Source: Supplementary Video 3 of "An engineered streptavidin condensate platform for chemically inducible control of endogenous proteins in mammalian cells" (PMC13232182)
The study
The authors tag proteins at their own genomic loci with a short streptavidin-binding peptide (SBP), express streptavidin fused to a condensate-forming PB1 domain, and add biotin, which competes with SBP for streptavidin. They test what this does to the tagged proteins and to the cell functions that depend on them.

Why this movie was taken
It looks at the kinesin-1 motor KIF5B together with one of its cargos. The cells are live human HT-1080 cells with both KIF5B alleles tagged with SBP-YFP, also expressing PB1-streptavidin (no fluorescent label of its own) and HaloTag-RAB6A. Left panel: endogenous SBP-YFP-KIF5B (green). Middle: HaloTag-RAB6A, a marker of Golgi-derived exocytotic vesicles, stained with a far-red Halo ligand (magenta). Right: merge. Fluorescence imaging with a 60x objective, one frame every 30 s; the printed clock runs from -3.0 to 20.0 min. Biotin (2 mM) is added at time 0, and a "+ Biotin" label marks treatment. Scale bar 10 µm.

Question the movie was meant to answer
Where are the KIF5B and RAB6A signals in the cell before and after biotin, and does either one change in distribution or movement, and when?

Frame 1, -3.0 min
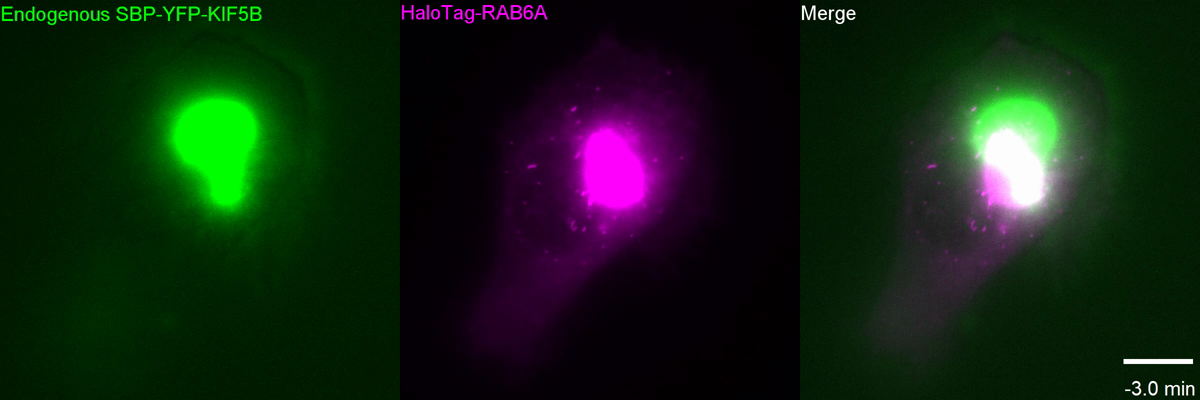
Kinesin-1, built around the KIF5B heavy chain, normally walks toward microtubule plus ends, which mostly point to the cell periphery. RAB6A marks the Golgi and the exocytotic vesicles that leave it; in HeLa cells KIF5B is the dominant motor carrying these vesicles outward, helped by the kinesin-3 KIF13B (PMC7710357). Here every KIF5B carries SBP, so PB1-streptavidin condensates can capture the endogenous motor. Biotin should outcompete SBP for streptavidin and set it free. The experiment asks whether KIF5B then spreads through the cell, and whether its cargo responds.

Before biotin, the cell holds nearly all its detectable KIF5B in one compact, two-lobed body about 16 µm long, leaving very little signal in the surrounding cytoplasm. This fits motor sequestered in a condensate, although the condensate itself is unlabelled, and the saturated display hides its internal structure and exaggerates its size. RAB6A forms a dense mass, probably the Golgi, beside a dim oval that is likely the nucleus. It overlaps the narrower KIF5B lobe, but widefield imaging cannot tell contact from stacking in depth. Some RAB6A vesicles lie around the Golgi and a few farther out, so sequestration has not abolished vesicles outside the Golgi. One frame cannot show whether they move.

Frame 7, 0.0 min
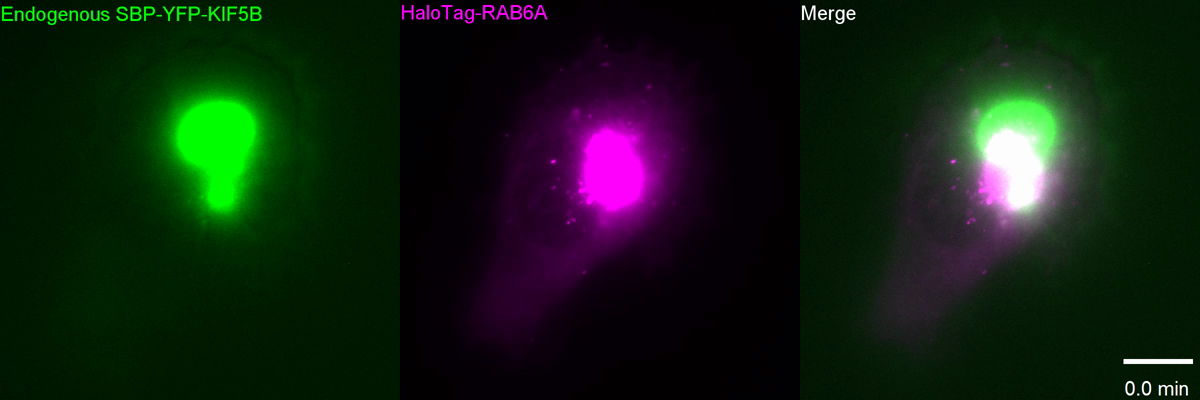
The cell keeps KIF5B sequestered through the whole baseline: the motor stays in the two-lobed body next to the Golgi, and the surrounding cytoplasm gains no detectable signal. Capture by PB1-streptavidin is therefore stable over three minutes without biotin, so a later loss from this body would stand out against it. The neck between the lobes thins about a minute before time 0, then fills again. That could be two soft condensates shifting against each other or a slight change in tilt or focus, but it is not motor release.

The RAB6A-marked Golgi holds its place and only about 25 to 35 vesicles are countable outside it, with no trend. They occupy different positions from frame to frame, with an occasional one near the cell edge, and practically none carries a KIF5B spot. Some vesicle movement therefore seems to persist with most KIF5B captured, probably through KIF13B, dynein or diffusion; in HeLa cells lacking KIF5B a few RAB6 vesicles also still run (PMC7710357). At 30 s per frame, individual vesicles cannot be followed reliably, so their speed and direction remain unknown.

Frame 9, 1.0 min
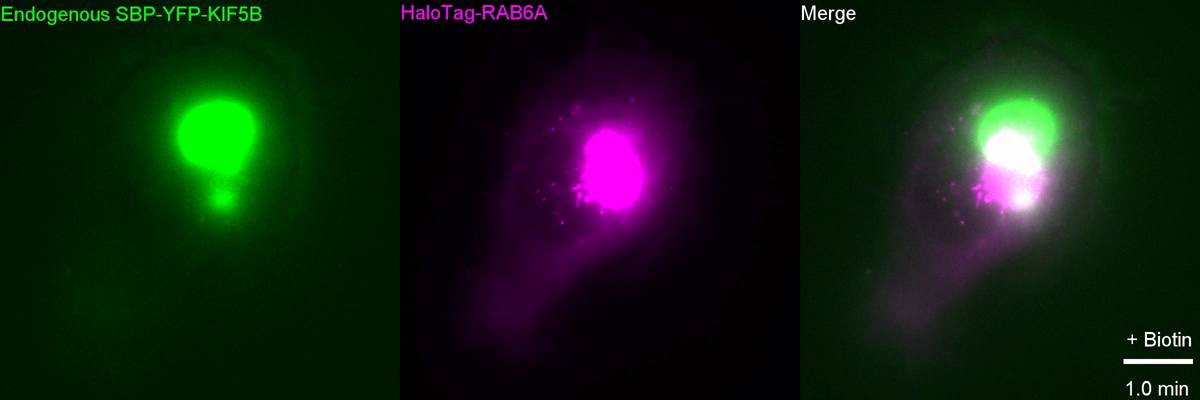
KIF5B is probably starting to leave the condensate between 0.5 and 1.0 min after biotin. At 0.5 min the two-lobed body looks as it did in the baseline; by 1.0 min the neck has faded to haze and the narrow lobe has shrunk to a dim spot, with its bright area halved. This goes beyond the pre-biotin thinning of the neck, since the lobe itself now dims, and RAB6A structures at the Golgi edge stay sharp, which argues against a large focus change. A smaller condensate holds less motor and has more surface for its volume, so it would probably empty first; in the paper's companion movie with labelled condensates, a smaller one also empties before the largest. The large lobe looks unchanged, but saturation could hide an early loss there. The freed motor cannot yet be seen elsewhere: the faint KIF5B signal in the cell's long extension is no brighter than it was before biotin.

The RAB6A-marked Golgi stays put. Vesicles near the cell edge at 0.5 min are gone at 1.0 min, within the baseline turnover, so the cargo shows no clear response yet.

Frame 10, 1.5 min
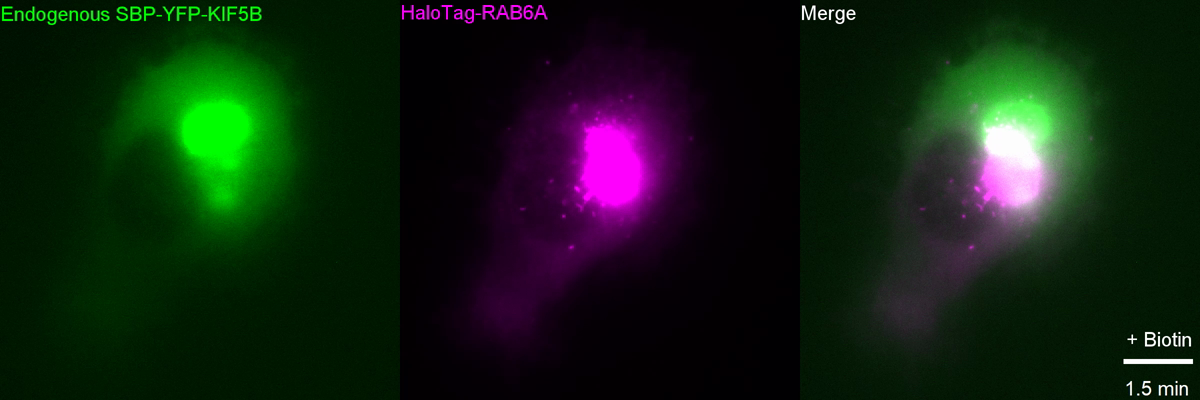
The cell is now clearly releasing KIF5B: within 30 s the motor floods the cytoplasm around the condensate while the large lobe itself shrinks and the narrow lobe fades further. Loss from the body together with gain outside it rules out simple bleaching. The new signal fills the cell body but leaves a dark oval at the nucleus, so it is real cytoplasmic motor rather than glare; kinesin-1 is too large to diffuse through nuclear pores. Biotin probably occupies streptavidin sites as SBP lets go, blocking recapture. The smooth haze suggests mostly diffusing motor, perhaps autoinhibited, rather than motor walking on microtubules. The long extension remains much dimmer, because it is thin or because little motor has reached it yet.

The cargo has not responded yet. The RAB6A-marked Golgi keeps its shape, and the 28 or so vesicles countable outside it, including a few toward the cell edge, match the number seen before biotin. None of the peripheral ones carries a KIF5B spot. Motor release therefore comes before any change in the vesicles.

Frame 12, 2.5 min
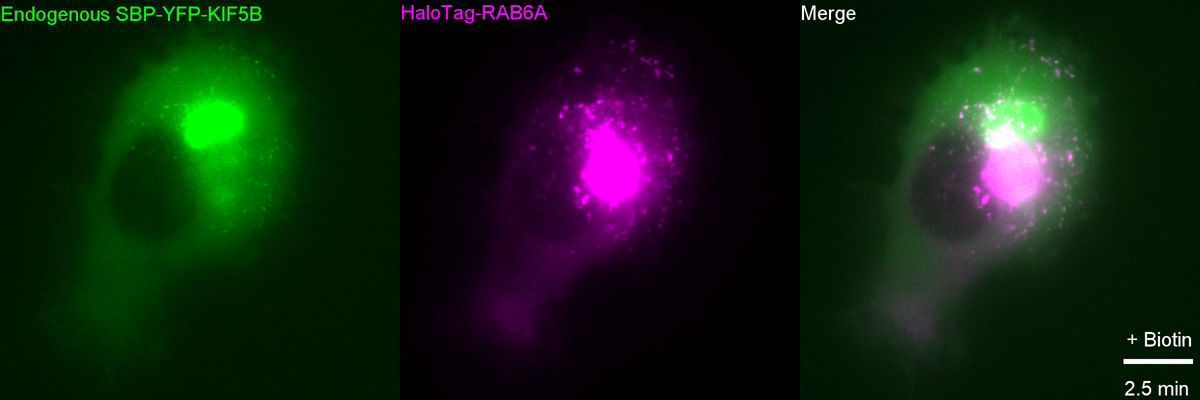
Freed KIF5B is now joining cargo. At 2.0 min, small KIF5B spots emerge beside the condensate and along the nuclear rim; by 2.5 min, more dot the cytoplasm out toward the cell edge. Over the same minute countable RAB6A vesicles jump from about 30 to nearly 80 and then just over 100. At 2.0 min most lie within 6 µm of the Golgi; by 2.5 min about a third lie farther out. Roughly a third of the peripheral RAB6A vesicles now carry a KIF5B spot, against about 2% before biotin, so the overlap is not chance or signal leaking between channels. The simplest reading is that released kinesin-1 binds RAB6A vesicles and walks them outward, so the cargo responds within about half a minute of the motor flooding the cytoplasm. Vesicles are no sharper than before, so refocusing is unlikely to explain the surge.

Meanwhile the large lobe keeps shrinking and the narrow lobe is almost lost in haze. The haze evens out and reaches further into the extension, so most freed KIF5B is probably still diffusing. The Golgi's main mass stays in place.

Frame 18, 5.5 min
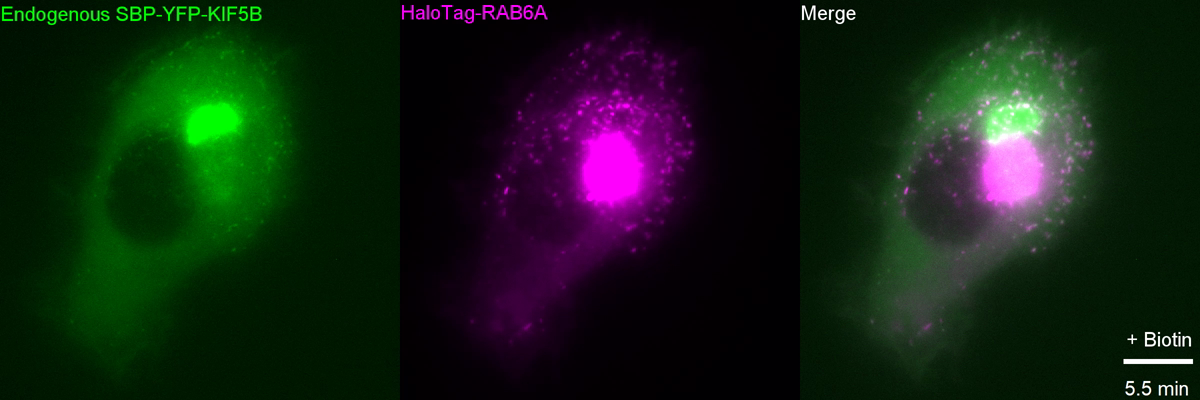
The cell now has freed KIF5B working on a growing pool of carriers. At 3.0 min, RAB6A gathers in bright, elongated structures wrapped around the condensate, and carriers already reach the cell margins beyond the condensate and beside the Golgi. By 3.5 min the elongated structures give way to many small vesicles. Vesicles farther than 9 µm from the Golgi nearly double between 3.0 and 5.5 min, and the first few enter the extension. This order, Golgi rim first, then margins, then extension, is what outward transport predicts. Kinesin pulling membrane into tubules that then break up would fit the early structures, though separate vesicles crowding together could look the same; in HeLa cells, the cutting itself needs myosin II and KIF20A (PMC5665954). The Golgi loses its ragged outgrowth toward the condensate, and its bright area is about a fifth smaller at 4.5 min than at 1.5 min, as if a backlog of carriers held near it were clearing.

KIF5B spots persist toward the periphery, some as short streaks near the edge around 4.0 min, and about 40% of peripheral carriers bear one, consistent with motor on moving or elongated carriers. Release has meanwhile slowed: the large lobe shrinks only gradually while the extension fills with diffuse motor. The remainder may be slow-leaving KIF5B, but saturation could make a small residue look large.

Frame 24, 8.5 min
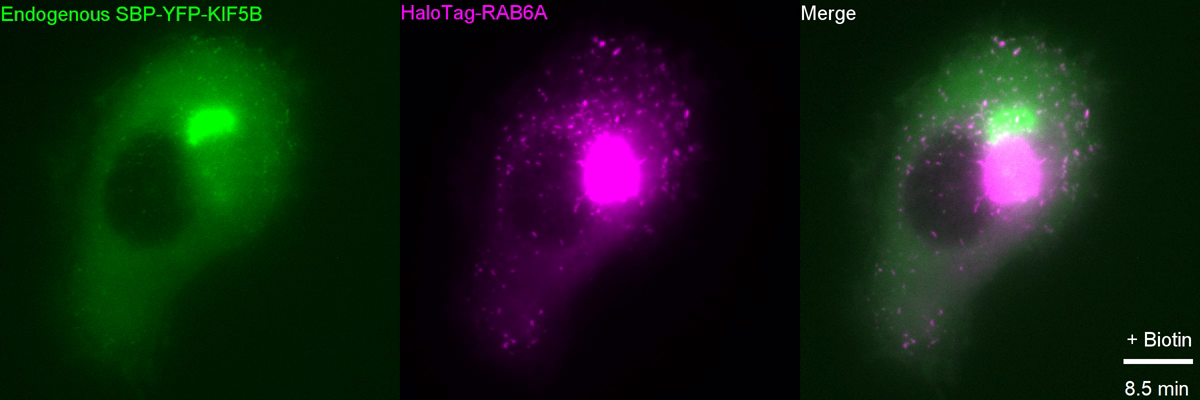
The cell has moved from a surge of motor and carriers to sustained delivery, and RAB6A carriers now populate its long extension. Carriers had already reached the margins of the cell body, and their number there hardly changes; in the extension they rise from about 6 at 5.5 min to about 20 at 8.5 min, when a cluster sits at its tip. Elongated carriers line the flank beside the Golgi from about 7.0 min, and bright ones gather at the margin beyond the condensate by 8.0 min. Plus-end transport into the most distant part of the cell would produce this, with crowding wherever carriers arrive faster than they fuse; in other cells, RAB6 vesicles dock at the cortex before exocytosis. The tip cluster is so far seen once, and no fusion is resolved.

The Golgi still supplies carriers: the total outside it stays near 150 to 170, vesicles remain dense around the condensate, and short tubules appear beside the nucleus at 6.0 min and below the Golgi at 8.0 min. Fine spikes also recur on the Golgi edge, so its earlier smoothing probably did not mark a cleared backlog.

The remaining KIF5B body thins slowly while the cytoplasmic pool barely changes, so release is nearing a plateau. Peripheral KIF5B spots persist on about 40% of carriers, so there is no sign that carriers shed their kinesin on arrival.

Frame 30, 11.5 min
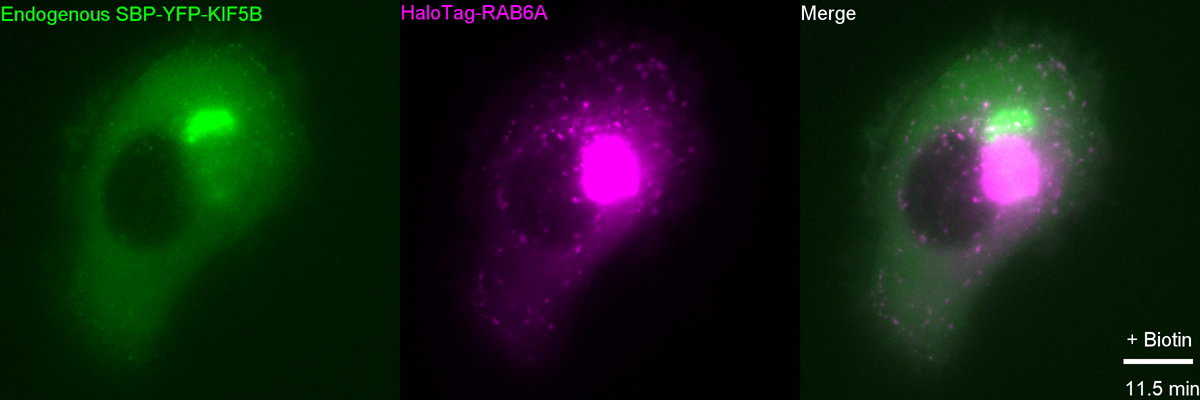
The cell is easing from a burst of carrier export toward a lower flow. Countable RAB6A carriers outside the Golgi fall from about 170 at 8.5 min to about 120 at 11.5 min, mostly between the Golgi and the margins of the cell body, while the extension keeps its 17 or so. The cluster at the extension's tip is still there at 9.0 and 9.5 min, so it was not a one-frame event, but it thins out by about 11.0 min. The cluster at the margin beyond the condensate disperses after 9.0 min, while elongated carriers keep appearing near the cell edge until 11.0 min. Arrival followed by fusion would fit, but carriers could also move away or leave focus, and no fusion is resolved.

Supply may be slowing too: the Golgi bristles with short tubules at 9.0 min, then looks smoother, with fewer bright vesicles around the condensate by 11.5 min. Diffuse RAB6A signal hardly falls, so photobleaching explains little of the drop. KIF5B spots decline in step, and nearly 40% of peripheral carriers still bear one, so the remaining carriers have not lost their motor.

Residual KIF5B thins slightly, mostly at its Golgi-facing end, and the cytoplasm around it dims about as much, as bleaching would do. Their ratio hardly changes, which supports the release plateau and argues against recapture.

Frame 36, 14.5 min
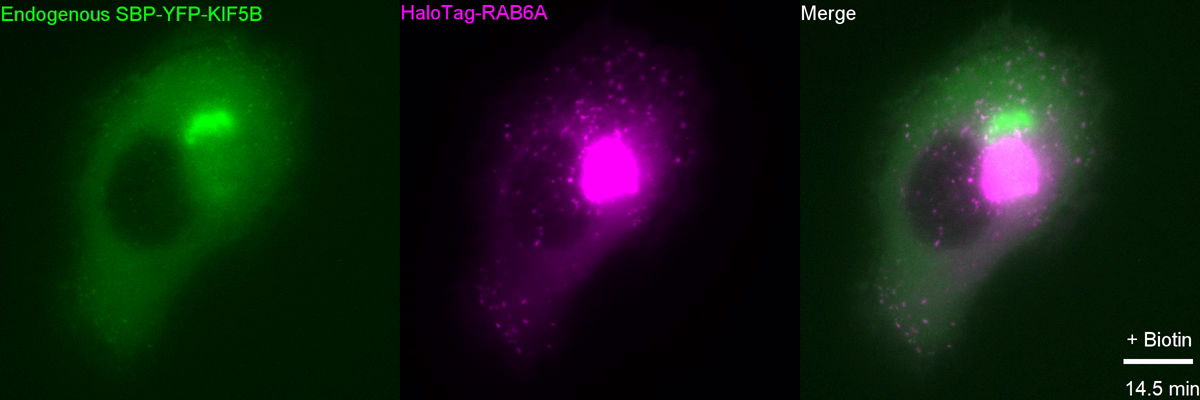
The cell has settled into a steadier state, with RAB6A carriers still being made and moved while KIF5B release is almost finished. The number of carriers outside the Golgi stops falling and stays near 105 to 120, so production and loss now roughly balance. Carriers form a loose arc along the margin beyond the condensate at 12.0 min, but by 14.5 min they are spread more evenly between that margin and the Golgi, as expected if arrivals no longer outpace fusion or departure. Elongated carriers lie beside the condensate at 12.0 and again at 14.0 min, with a small group there at 14.5 min, so the Golgi still exports; the numbers near it fluctuate too little to show distinct pulses. Vesicles also keep populating the extension, which holds about 15.

The residual KIF5B body thins a little further, while the cytoplasm near it also dims slightly, so any remaining release is too small to see against bleaching. Most freed motor forms a smooth haze and is probably diffuse and inactive, yet about a third of peripheral carriers still bear a faint KIF5B spot. Few copies are likely needed per carrier: in rescued HeLa knockout cells, RAB6 vesicles carried only one or two KIF5B dimers (PMC7710357).

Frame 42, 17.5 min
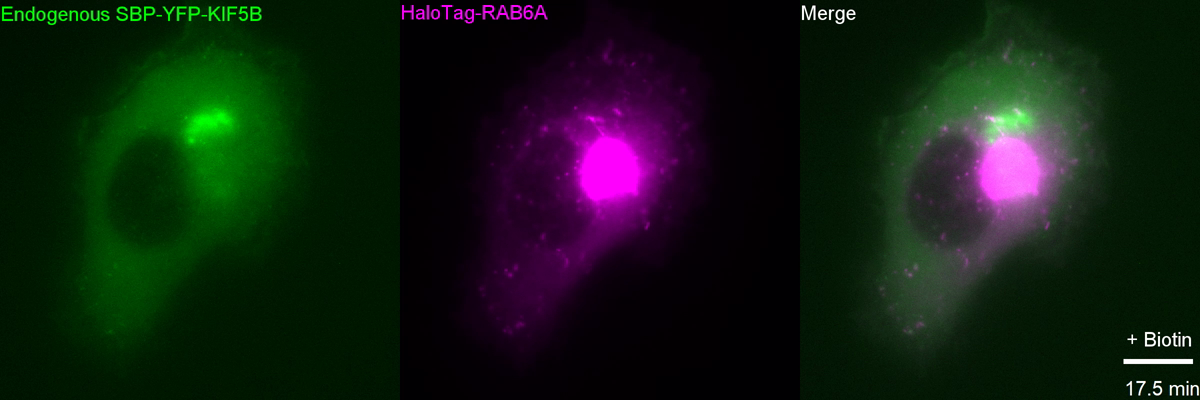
The Golgi is still making carriers, and at 17.5 min it offers the clearest sign yet of how. A thin, straight RAB6A tubule about 3 µm long runs from its condensate-facing edge to bright, elongated membranes beside the residual KIF5B body. Motors pulling membrane along a microtubule would produce this shape, but whether KIF5B drives this tubule is a guess, because the condensate's glare hides any motor on it. A spike at the Golgi's opposite edge grows from about 16.0 to 17.0 min and then shortens without a resolved carrier detaching, so not every outgrowth need yield one.

The pool of carriers nevertheless shrinks again, from about 115 at 14.5 min to about 70 at 17.5 min, in the cell body and the extension alike, while a few large, elongated carriers gather at the margin beyond the condensate around 16.5 to 17.0 min. Net supply has probably fallen, or fusion now outpaces it. Diffuse RAB6A signal barely changes, so bleaching explains little; refocusing could contribute, since the thin, ruffled cell edge also becomes clearer. KIF5B spots fall with the carriers, and about 30% of peripheral carriers still bear one.

The residual KIF5B body looks slightly thinner and more uneven, while the cytoplasm beside it dims by a similar fraction, so the plateau holds and bleaching probably accounts for most of the fading.

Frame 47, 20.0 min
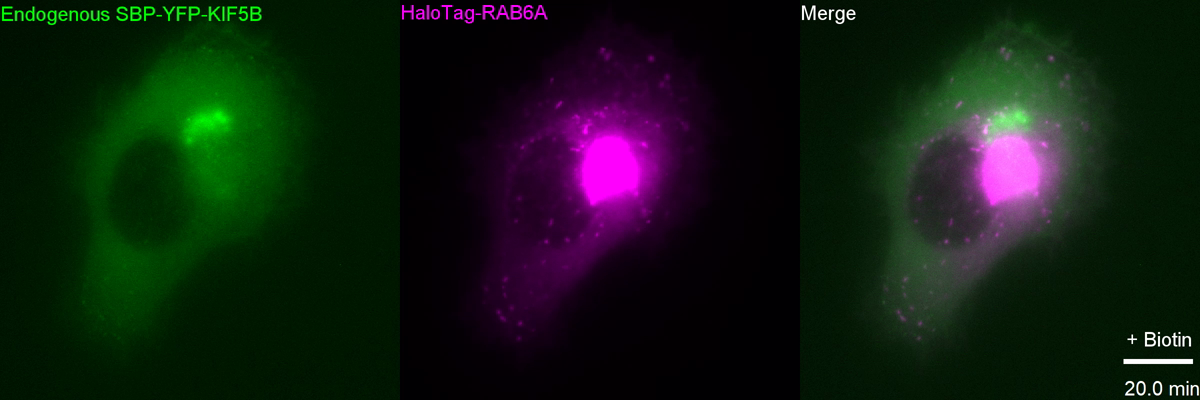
The Golgi is still sending out some RAB6A carriers 20 min after biotin, but at a low level. The number outside it stays near 60 to 75, well below the level of about 115 at 14.5 min yet still about twice the number seen before biotin. The tubule is gone by 18.0 min, leaving a short stub at the Golgi edge and scattered small vesicles near the condensate, which would fit a tubule breaking up, though retraction or rapid departure is equally possible. After a quieter frame at 18.5 min, the Golgi's nuclear side bristles with short outgrowths at 19.5 min, and elongated carriers lie between it and the condensate at 19.5 and 20.0 min, without raising the total much. Rounder RAB6A spots remain along the margin beyond the condensate and in the extension, perhaps carriers waiting to fuse. About 30% of peripheral carriers still bear a KIF5B spot.

The residual KIF5B body keeps fading and now falls to the edge of saturation, showing itself as a few clumps rather than one solid mass; the cytoplasm beside it hardly changes. Biotin thus moved KIF5B from condensate to cytoplasm mainly within a few minutes, and RAB6A carriers spread outward soon after, many with KIF5B on them. The timing and overlap support kinesin-driven export, but without an untreated cell over the same period they do not prove it.

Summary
Kinesin-1 carries Golgi-derived RAB6A vesicles toward microtubule plus ends, so capturing KIF5B in PB1-streptavidin condensates should starve that traffic of motor. From -3.0 to 0 min the cell holds nearly all detectable KIF5B in a two-lobed body beside the Golgi, and its 25 to 35 countable RAB6A vesicles lie mostly near the Golgi. After biotin competes with SBP, the narrow lobe dims by 1.0 min and KIF5B floods the cytoplasm by 1.5 min, sparing the nucleus, while the vesicles are still at baseline. RAB6A vesicles jump to nearly 80 at 2.0 min and about 165 by 5.5 min. They appear first around the Golgi and condensate, then at the margins of the cell body from 2.5 to 3.5 min, and last in the extension, which fills up to 8.5 min. A third or more of peripheral carriers bear a KIF5B spot, against about 2% before biotin. Most KIF5B release is over by about 8.5 min, leaving a slowly fading residue. The Golgi stays in place and keeps forming carriers, but their number falls from about 170 at 8.5 min to about 120 at 11.5 min and about 70 by 17.5 to 20.0 min, still twice the baseline.

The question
The movie answers clearly for KIF5B distribution: the motor is concentrated beside the Golgi before biotin (-3.0 to 0.5 min), leaves from about 1.0 min, is plainly cytoplasmic at 1.5 min and approaches a plateau by about 8.5 min. It also shows that RAB6A vesicles become about five times more numerous and more peripheral from 2.0 to 5.5 min, while the main Golgi mass stays put; vesicle sharpness does not change, so focus is unlikely to explain the surge. It answers only partly for movement: vesicles change position throughout and spread outward as a population, but 30 s intervals prevent reliable tracking of single-vesicle speed or direction. One cell without a mock-treated or biotin-only control cannot prove that freed KIF5B caused the cargo response.

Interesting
1. A KIF5B residue persists beside the Golgi to 20.0 min, fading mostly in step with the nearby cytoplasm and ending as a few clumps. It could be slow-leaving motor, aggregated protein or motor on local membranes. In the paper's companion movie with labelled condensates, the condensates survive biotin, and the leftover KIF5B lies both over one of them and in a patch nearer the nucleus. I am confident it persists, but not why. Label PB1-streptavidin, use unsaturated exposures and bleach the residue to measure exchange.

2. Carriers surge around 3 to 9 min, then fall by more than half, while KIF5B stays in the cytoplasm, dimming by roughly a fifth in most places, probably by bleaching. Diffuse RAB6A signal falls far less than the carriers, so bleaching does not explain their decline. The cell may release a backlog accumulated during capture, then settle to normal flow. A backlog is not required, though: HeLa cells lacking these kinesins secrete normally but fuse vesicles close to the Golgi (PMC7710357), so longer journeys alone could put more vesicles in view. Confidence is moderate; focus could contribute to the late fall. Compare different capture durations in fast 3D imaging, with a secreted cargo reporter to detect where and when fusion occurs.

3. Most freed KIF5B looks diffuse, yet KIF5B spots stay on about 40% of peripheral carriers at 3 to 11 min and about 30% at the end, their number falling along with the carriers. Much of the motor may be autoinhibited, with few copies per carrier; an uncaptured neighbouring cell in the companion movie also shows mainly diffuse KIF5B. I am fairly confident of the overlap, less so of inactivity, because haze could mask spots. Use TIRF two-colour tracking, and repeat with an autoinhibition-defective KIF5B mutant.

